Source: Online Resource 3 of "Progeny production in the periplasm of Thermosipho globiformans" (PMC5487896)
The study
The authors film living T. globiformans MN14, a rod-shaped, anaerobic, thermophilic bacterium with a sheath-like outer envelope. It can also take a spheroid form, in which an outer membrane encloses one or more cells and a large fluid space (periplasm). They study how spheroids arise, grow and reproduce.

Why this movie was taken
To examine the periplasm of a spheroid in a living culture. Unstained strain MN14 in a sealed anaerobic chamber at about 65 °C, transmitted light without phase contrast, normally 400×, single panel. No fluorescent marker; colours report nothing specific. Pre-cultivated 3 h, scene taken 6 h after observation began. Frame interval and playback speed not stated. Scale bar 10 µm. The arrow marks the objects of interest; nothing else is labelled, and the dark material is not identified.

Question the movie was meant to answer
What can be seen at the arrow in the spheroid periplasm, and how does it behave over time?

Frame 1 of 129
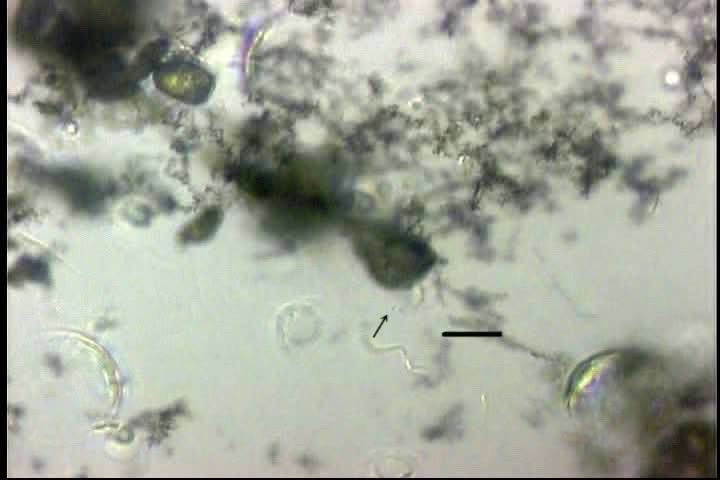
Thermosipho globiformans is a fermenting, heat-loving rod whose outer envelope, the toga, fits loosely around the cell. In Thermotogales generally, the toga balloons away from the cell body at the poles, widening the periplasm there [PMC3387000]. In a spheroid this goes to an extreme: one outer membrane encloses one or more cells in a large volume of fluid. The experiment asks what lies in that fluid, and whether it stays put, drifts, or changes in number or form.

Six hours into observation at about 65 °C, the culture is heterogeneous. Beyond the arrow tip, just below a dense, pear-shaped body, lie two faint dark specks of about a micrometre or less, roughly 1.5 and 2.5 µm from the tip; they could be small cells, membrane vesicles, cell fragments or particles. A thin, kinked filament close by, roughly 15 µm along its length, is probably a chain of cells or an emptied sheath. A pale ring about 8 µm wide could be a small spheroid, with one dark spot just inside its rim, and the bright crescents could be cells curved along the envelopes of larger ones. The outer membrane around the arrowed specks cannot be traced, so their periplasmic location rests on the study's description. Dark, unidentified aggregates crowd much of the field. One frame cannot separate active movement from Brownian motion or flow.

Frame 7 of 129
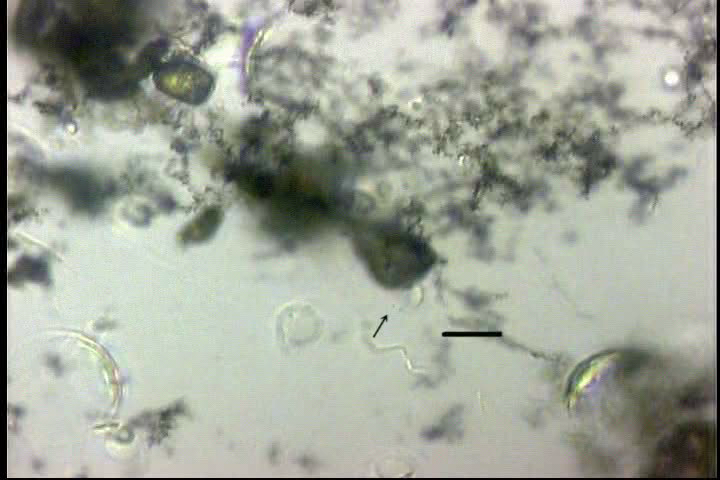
The two specks beyond the arrow tip hardly move over these frames, so they do not yet behave like freely suspended particles. The nearer one shifts by only about 0.3 µm and the farther one by about 0.1 µm, no more than noise would give for objects this faint. The aggregates, large crescents and kinked filament also keep their positions, so bulk flow and stage drift are absent. At 65 °C water is less than half as viscous as at room temperature, and a free micrometre-sized particle would wander by about its own width within a second. Either very little time has passed or something holds the specks, and without a frame interval these cannot be separated.

The clearest movement is in a short, thin rod in the clear fluid below the scale bar, which tilts slightly, shifts by under a micrometre and dims. It is probably a loose cell or fragment turned by thermal motion. No spheroid visibly grows or divides.

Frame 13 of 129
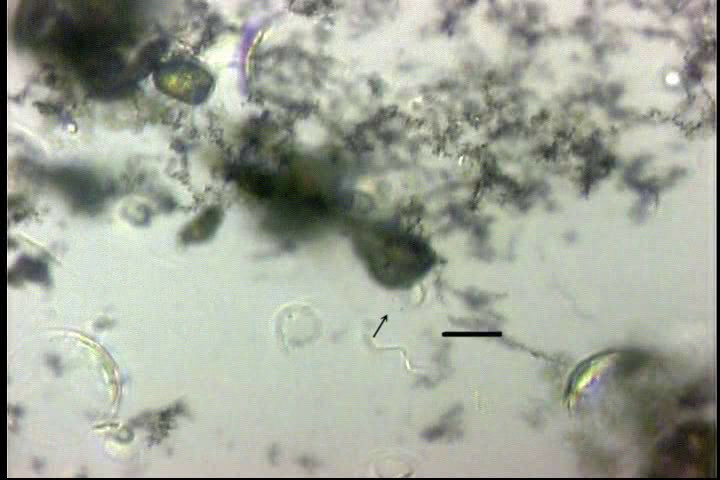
One of the two specks beyond the arrow tip disappears while the other stays. The nearer one falls to the noise level by about frame 8, as a small body would on drifting out of focus or away. The farther one, about 2.5 µm from the tip, keeps its place and contrast, so it is a lasting object and not a flicker. A fainter dot has appeared about a micrometre from the vanished speck, toward the pear-shaped body; it could be the same speck, displaced, but I cannot be sure. If both lie in one spheroid's periplasm, one may be loose in watery fluid and the other held, but the enclosing membrane is still not visible.

The pale oval body under the pear-shaped mass has stayed put and gained a little contrast along its dark outer edge, probably by turning slightly. Beside the dark aggregates, a small ring-like body about 5 µm wide keeps its hooked inner outline and position, so it is held fast. The larger crescents, kinked filament and aggregates remain in place, and no growth, release or division is visible.

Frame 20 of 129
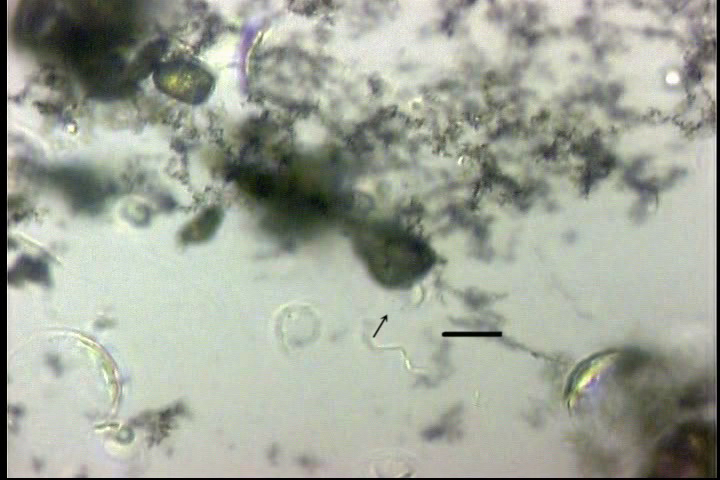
The remaining speck beyond the arrow tip stays where it was, within about 0.2 µm, so it is probably held or confined. Fainter dots also show between it and the pear-shaped body and then fade, always within about 2-3 µm of the tip. Those would fit loose bodies passing through focus, but they are too faint to follow or count, and noise could make some of them. A free particle of this size should jostle more visibly than the lasting speck does, unless very little time has passed.

The pale oval body beneath the pear-shaped mass keeps its place and outline. The small ring-like body beside the aggregates is also unchanged, with the same hooked inner outline. The pale ring about 8 µm wide and the large crescents keep their size, and the kinked filament shifts by only a fraction of a micrometre, so no spheroid growth or division is detectable.

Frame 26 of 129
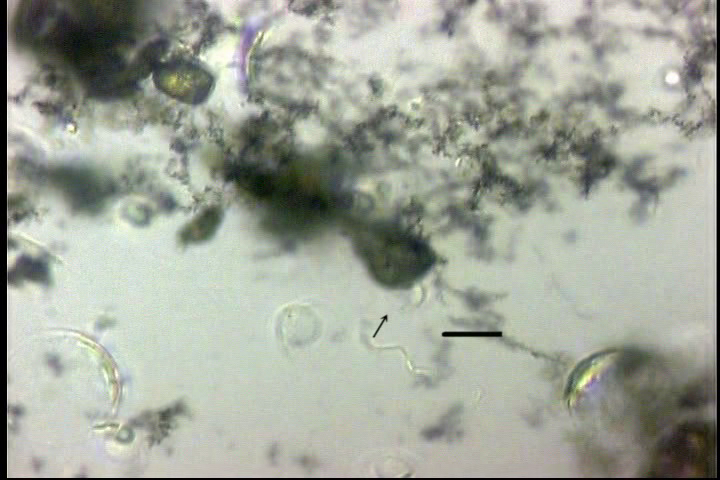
The pale ring about 8 µm wide gives the best look at what a small spheroid might contain. A tiny dark spot lies just inside its rim and has been there, equally distinct, since the first frame, moving by only about 0.3 µm. The whole ring has also shifted by a fraction of a micrometre, so spot and rim are probably rocking together. That fits a small cell or granule held at the envelope better than a particle loose in fluid, though a speck stuck above the ring could look the same.

The short rod below the scale bar alternates between a thin line and a broader, paired outline, ending as a faint oval within about a micrometre of its place. It is probably a small cell or fragment turning end over end, not changing shape. A very faint thread above the large crescent flexes slightly at its lower end, so it is pliable.

The lasting speck beyond the arrow tip keeps its place, and the oval body beneath the pear-shaped mass has not moved away. No growth or division is visible.

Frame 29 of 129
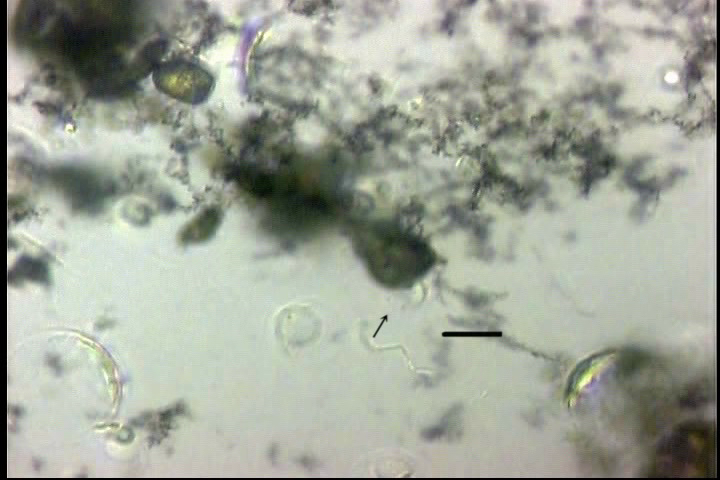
The loose bodies keep turning, with no sign of swimming, growth or division. The short rod below the scale bar shows this best: it goes from a faint oval through a paired outline to a short, thin streak, all within about a micrometre. That fits a small cell or fragment tumbling by Brownian motion, since a swimming cell would be expected to make headway.

The dark spot inside the rim of the pale ring keeps its place and contrast while the ring keeps its width. A particle free in the fluid would be expected to stray, so the spot is probably held near the envelope.

The dark edge of the oval body beneath the pear-shaped mass moves slightly away from the arrow, by about 0.1 µm. The lasting speck beyond the arrow tip shifts the same way by about 0.2 µm and remains distinct, so it can still be followed.

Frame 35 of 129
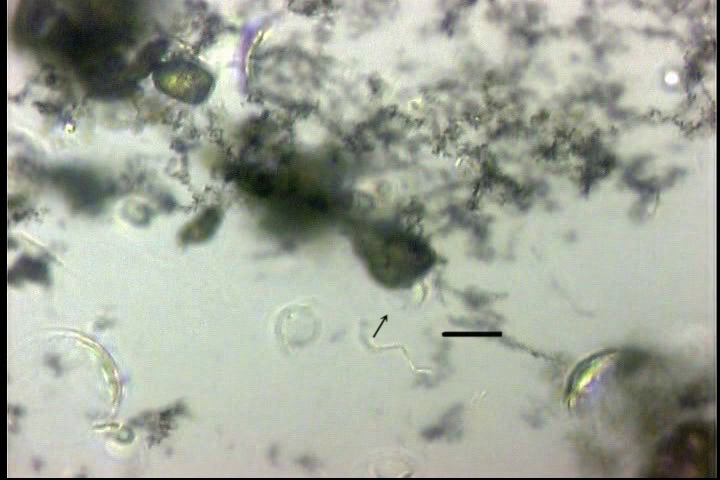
The loose bodies still rock and turn where they lie, and nothing divides, bursts or swims away. The short rod below the scale bar changes from a single streak back to a paired outline in nearly the same spot. That return to an earlier appearance supports tumbling: a dividing cell would not be expected to switch back and forth between one outline and two. A small bright bead at the far end of the aggregates, round at the start, now shows a hooked outline, as a curled cell would after turning.

In the pale ring about 8 µm wide, the dark spot stays just inside the upper rim, within about 0.2 µm of its last position, while the diameter holds. This again favours a body fixed to the envelope of a slightly rocking spheroid.

The oval body beneath the pear-shaped mass stays elongated and attached or trapped there. The lasting speck beyond the arrow tip is still visible and has moved by only about 0.2 µm, so it too is held or confined.

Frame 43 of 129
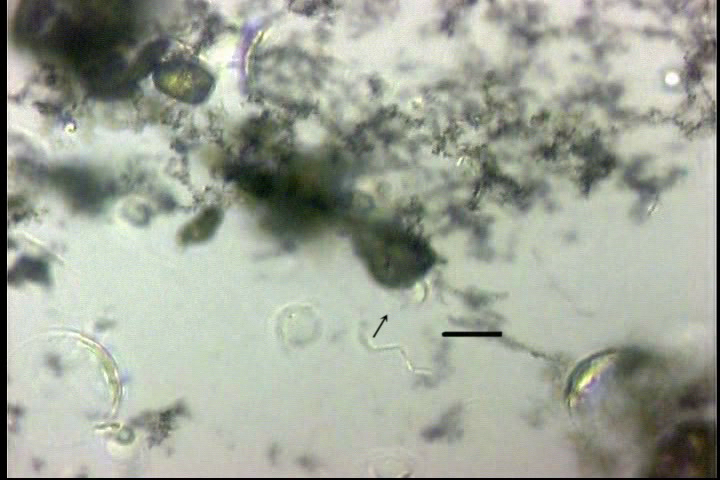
The suspended bodies are still turning and the spheroids hold their form, so the culture shows thermal motion but no visible growth step. The short rod below the scale bar splits into two separate bright ends and then fades almost completely, while shifting about 1-2 µm toward the neighbouring aggregate. It has probably tilted or drifted out of focus, and its disappearance alone is no evidence of lysis. At the edge of the aggregates on the far side of the field, another small rod-like body brightens into a short streak without travelling, as a loosely held cell or fragment would when it turns.

The oval body beneath the pear-shaped mass looks fuller, and its dark outer edge is stronger and about 0.2 µm farther from the arrow, so it has turned or shifted slightly on its attachment. The pale ring keeps its diameter, and the spot beneath its upper rim is as distinct as before in the same place, favouring something held at the envelope. The lasting speck beyond the arrow tip also stays in place, within about 0.2 µm.

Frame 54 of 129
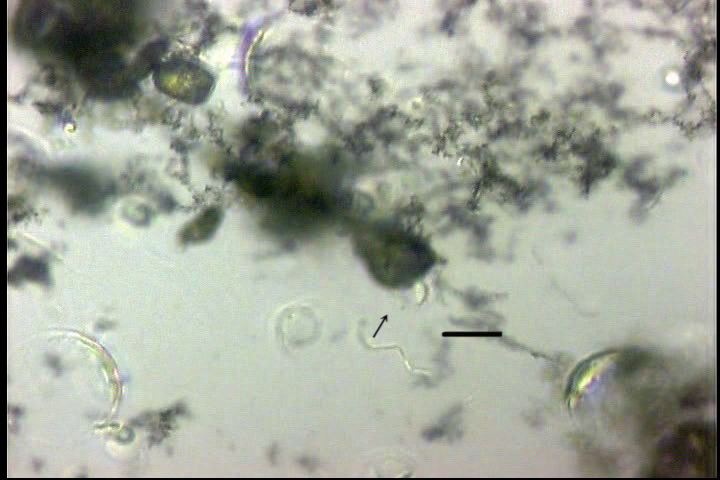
The spheroid envelopes hold their shape while small, loosely held bodies turn around them. The ring-like body beside the aggregates keeps the same hooked inner outline and position, so it is a curled cell or small spheroid held fast, with no sign of growth or wall remodelling.

The oval body beneath the pear-shaped mass becomes brighter and more sharply edged without widening much. A curved cell turning more nearly edge-on to the view would do this, and so would a small focus change of that body alone. The streak at the far edge of the aggregates lengthens and dims in place, consistent with turning. The thin thread above the large crescent stands out better and its lower end bends differently, supporting its pliability. The rod below the scale bar is barely visible beside the neighbouring aggregate.

The spot inside the pale ring stays distinct and in place, in line with attachment near the envelope. The lasting speck beyond the arrow tip also remains, having moved about 0.2 µm at most. Its enclosing membrane is still not visible.

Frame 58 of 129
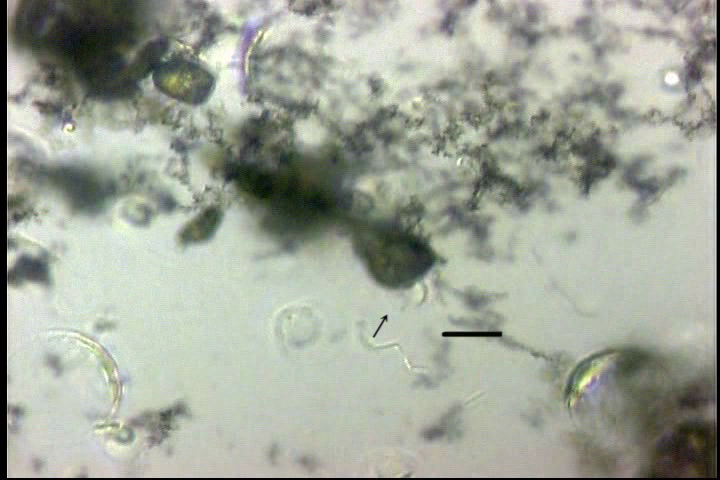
The rod below the scale bar is intact after all: it returns first as a faint line and then sharpens into a straight streak about 4 µm long, about a micrometre from where it was last faintly seen. A lysed cell would not come back, so its absence was a tilt or a brief excursion out of the focal plane. It has probably turned broadside to the view, and the lack of steady headway again favours Brownian tumbling over swimming.

The kinked filament flexes: its middle arm tips up by about 0.5 µm, the bend below it sharpens, and its free upper end swings outward by about as much. The filament is therefore pliable and anchored only in part. Elsewhere in this study, living rods also flex at a bend, so it could well be a chain of cells.

The oval body beneath the pear-shaped mass narrows slightly without leaving its place. In the pale ring, the spot beneath the upper rim holds its position, as a body attached near the envelope would. The larger envelopes keep their form, and the lasting speck beyond the arrow tip stays within about 0.2 µm.

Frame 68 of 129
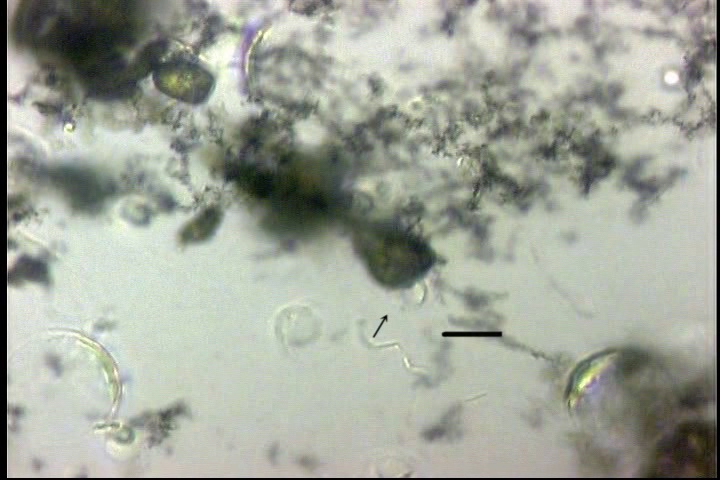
The loose bodies continue to turn while the spheroids and aggregates stay as they were, so no growth step shows in this interval. The rod below the scale bar swings by roughly 10-15° in the plane of view while its centre shifts by about half a micrometre, and it remains a straight streak about 4 µm long. A stiff cell or fragment rotated by thermal motion would behave this way. A swimming cell would be expected to make headway, though a weakly tethered cell could also pivot like this.

The body beneath the pear-shaped mass keeps its crescent-like form against the same spot, with little change. The spot inside the pale ring remains beneath the upper rim throughout, somewhat weaker at the end while the rim holds its diameter. It has not strayed by more than about 0.2 µm, so attachment near the envelope is the simpler reading. The lasting speck beyond the arrow tip can also still be followed and barely moves; no enclosing membrane can be resolved around it.

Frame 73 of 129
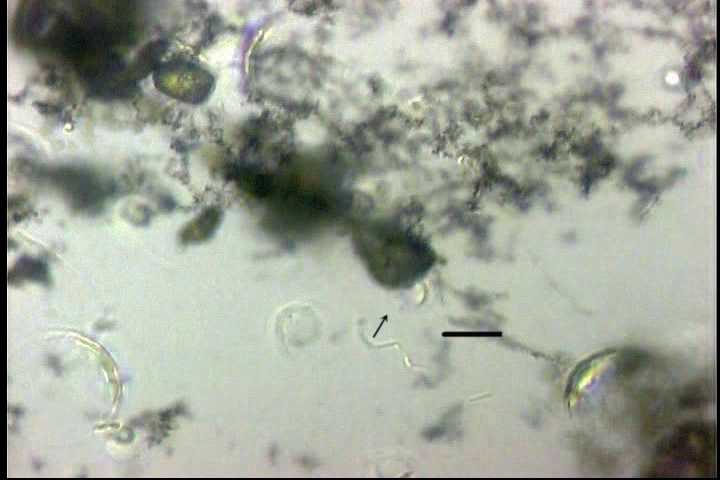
Loose bodies keep turning, and no envelope visibly grows, opens or divides. The rod below the scale bar remains a straight streak about 4 µm long and shifts by no more than about a micrometre, with only a slight change of tilt. Its constant length and lack of steady headway keep Brownian rotation ahead of swimming or growth.

At the far edge of the aggregates, the small rod-like body that had dimmed is again a distinct short streak near its earlier place. That return suggests a loosely held cell or fragment turning back into view rather than a new cell.

The body beneath the pear-shaped mass brightens again along its inner side, with a darker outer edge. Elsewhere in this study a spheroid's dish-shaped cell appears as just such a bright crescent, strengthening and fading as it turns. The body here could be a small curved cell of that kind, though this is a guess. The pale ring keeps its diameter and its spot, and the lasting speck beyond the arrow tip stays in place.

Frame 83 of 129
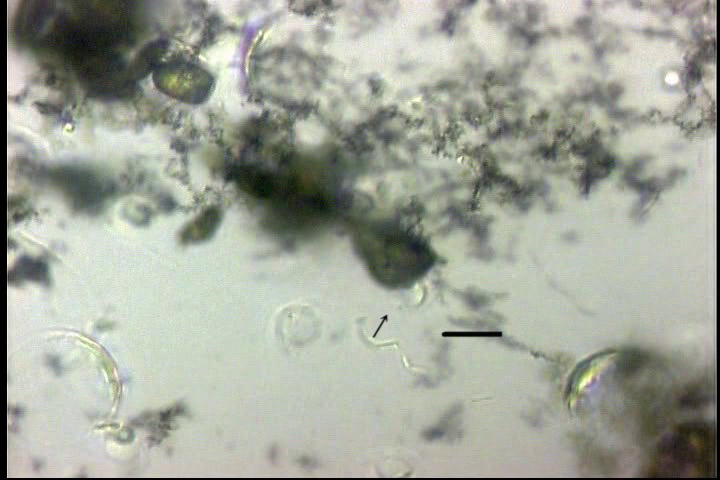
The visible changes are again in loose bodies turning or shifting focus, with no spheroid growth, release or division. The rod below the scale bar stays a clear streak for most of the interval, then levels out and weakens to a thin line with a bright and a dark edge, close to the same spot. It has probably tilted, and the double edge is no sign of division. The streak at the far edge of the aggregates loses contrast without moving away, as a turning rod would.

In the pale ring, the dark spot stays distinct beneath the upper rim while the diameter holds, which fits attachment near the envelope, though a particle trapped close to the rim could also do this. The body beneath the pear-shaped mass stays put and keeps its contrast. The lasting speck beyond the arrow tip has drifted back toward the arrow by about 0.3 µm, and the edge of that body has also moved slightly the same way. Both may belong to one flexible structure.

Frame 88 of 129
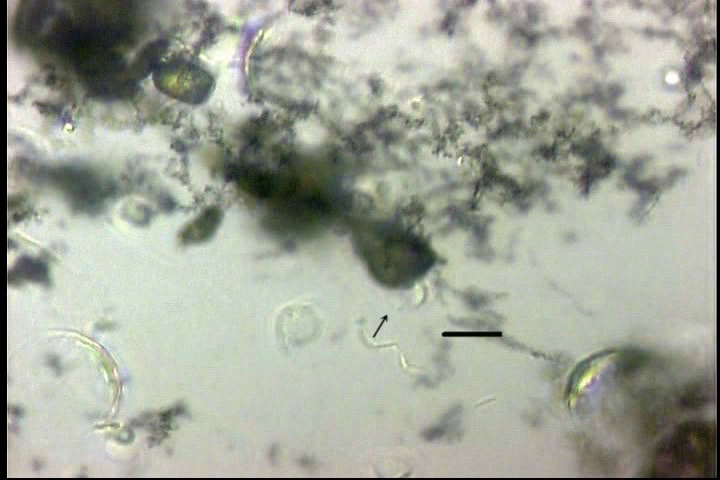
The suspended bodies keep rotating while the envelopes hold their form. The rod below the scale bar swings over several successive frames from nearly level to a tilt of roughly 20-25°, sharpening from a faint line back into a clear streak about 4 µm long. The single clear streak returns after the faint double edge seen earlier, again arguing against division. A gradual swing with a displacement of under a micrometre fits rotational Brownian motion of a stiff cell or fragment, though a weak tether remains possible.

In the pale ring, the spot beneath the upper rim dims a little and shifts by about 0.3 µm, but it stays distinct while the diameter holds. A slight tilt or focus shift of the whole body would do this, so a particle need not have moved through the fluid. The lasting speck beyond the arrow tip is somewhat fainter in nearly the same place, and no membrane is resolved around it.

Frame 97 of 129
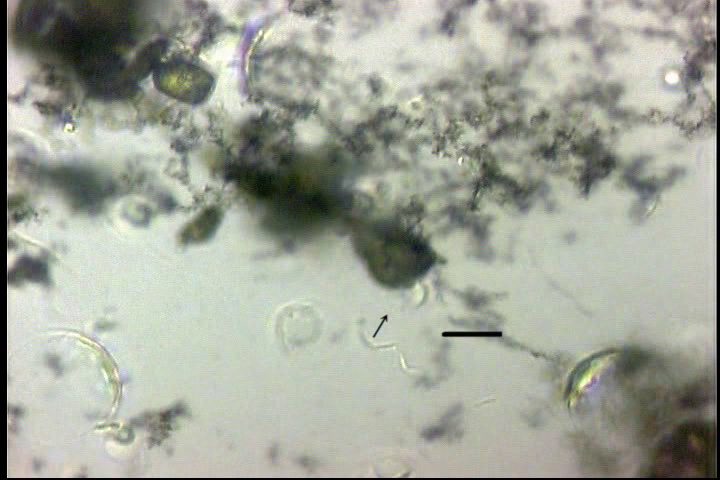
Loose bodies turn in place, and no envelope visibly grows, opens or divides. The rod below the scale bar holds its tilt at first, then becomes flatter, with one end fainter than the other. That end has probably tipped out of focus. The small body at the far edge of the aggregates does the reverse, brightening to a thin, curved sliver in its old place. Because the two change oppositely, a focus shift of the whole field is less likely than separate thermal turning of each body. The lower arm of the kinked filament also shifts slightly, in keeping with its pliability.

In the pale ring, the dark spot stays inside the upper rim with the same contrast while the diameter holds, which still points to attachment near the envelope. The lasting speck beyond the arrow tip moves about 0.4 µm away from the arrow and is faint but still above the noise. That is more than over most intervals, but an apparent shift of this size is also seen for fixed specks of similar faintness.

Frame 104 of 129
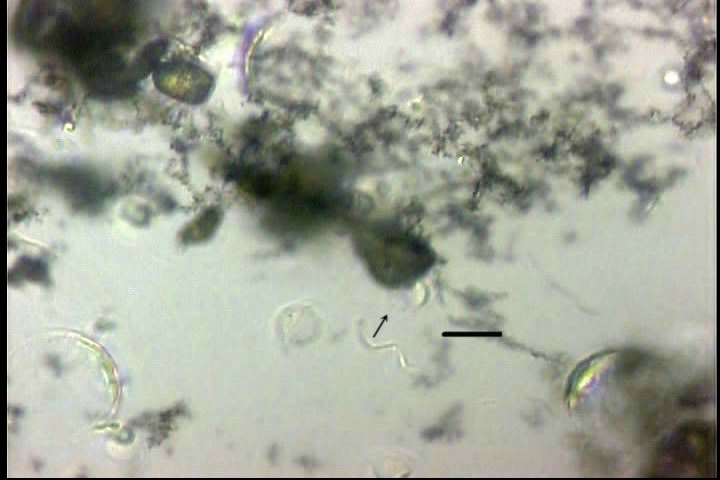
The small bodies keep turning, with no envelope growing, opening or dividing. The rod below the scale bar shortens and fades from a clear streak until it is barely discernible. The small body at the far edge of the aggregates changes much less, and the pale ring stays clear, so the whole field has not gone out of focus. The rod has probably tilted or moved out of the focal plane by itself. Its fading does not indicate lysis, as it has recovered before.

The faint thread above the large crescent bends more at its lower end while the rest stays in line, again suggesting a pliable filament pushed about by thermal motion. In the pale ring, the dark spot remains beneath the same part of the upper rim and the diameter holds, as a body attached near the envelope would. The lasting speck beyond the arrow tip shows again a little more clearly, within about 0.3 µm of its last position. The edge of the body beneath the pear-shaped mass moves outward by about 0.2 µm in the same direction.

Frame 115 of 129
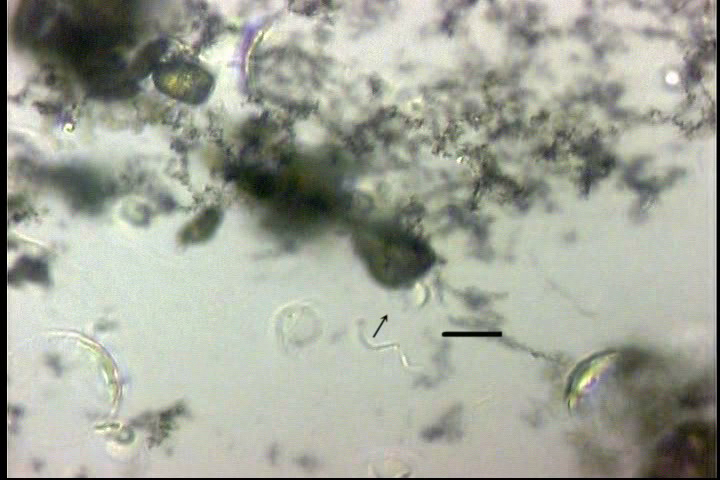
Loose bodies still turn while the spheroid envelopes hold their form. The rod below the scale bar, barely discernible before, shows as a faint, more tilted streak close to the same spot, so its fading was again a tilt or focus excursion and not lysis. The small body at the far edge of the aggregates stays a short streak for much of the interval and dims by the end. The two do not change together, which favours separate thermal turning over a focus change of the whole field.

The body beneath the pear-shaped mass grows a stronger bright core and a darker edge, and the edge lies farther from the arrow than at any earlier time. The lasting speck beyond the arrow tip shifts the same way by about 0.3 µm, so the two may be joined or attached to the same structure. The ring-like body beside the aggregates is unchanged. In the pale ring the dark spot keeps its place and most of its contrast, in line with attachment near the envelope.

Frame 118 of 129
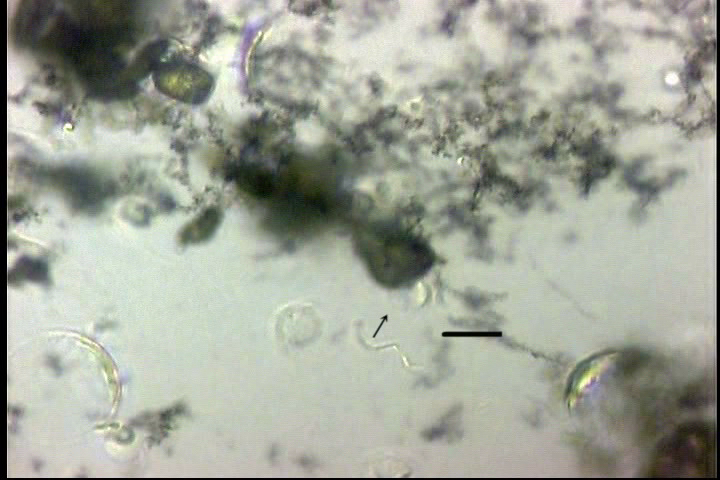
This short interval adds only more turning of loose bodies. The rod below the scale bar goes from a faint tilted streak to one that is almost lost, close to its last place. It has probably tipped out of focus, as before.

At 65 °C, a free rod about 4 µm long should turn by tens of degrees within a second or so, and should also wander by about a micrometre in that time. This rod has swung from upright to nearly level and its centre has wandered by about 3 µm since the start. Turning and wandering therefore agree with free Brownian motion over a few seconds, without a tether. A loose particle of about a micrometre should then have strayed by several micrometres. The lasting speck beyond the arrow tip has stayed within little more than one, so it is probably attached or closely confined, unless it lies where movement is hindered.

The dark edge of the body beneath the pear-shaped mass moves outward again by about 0.2 µm, and the speck moves the same way. The pale ring and large envelopes keep their size.

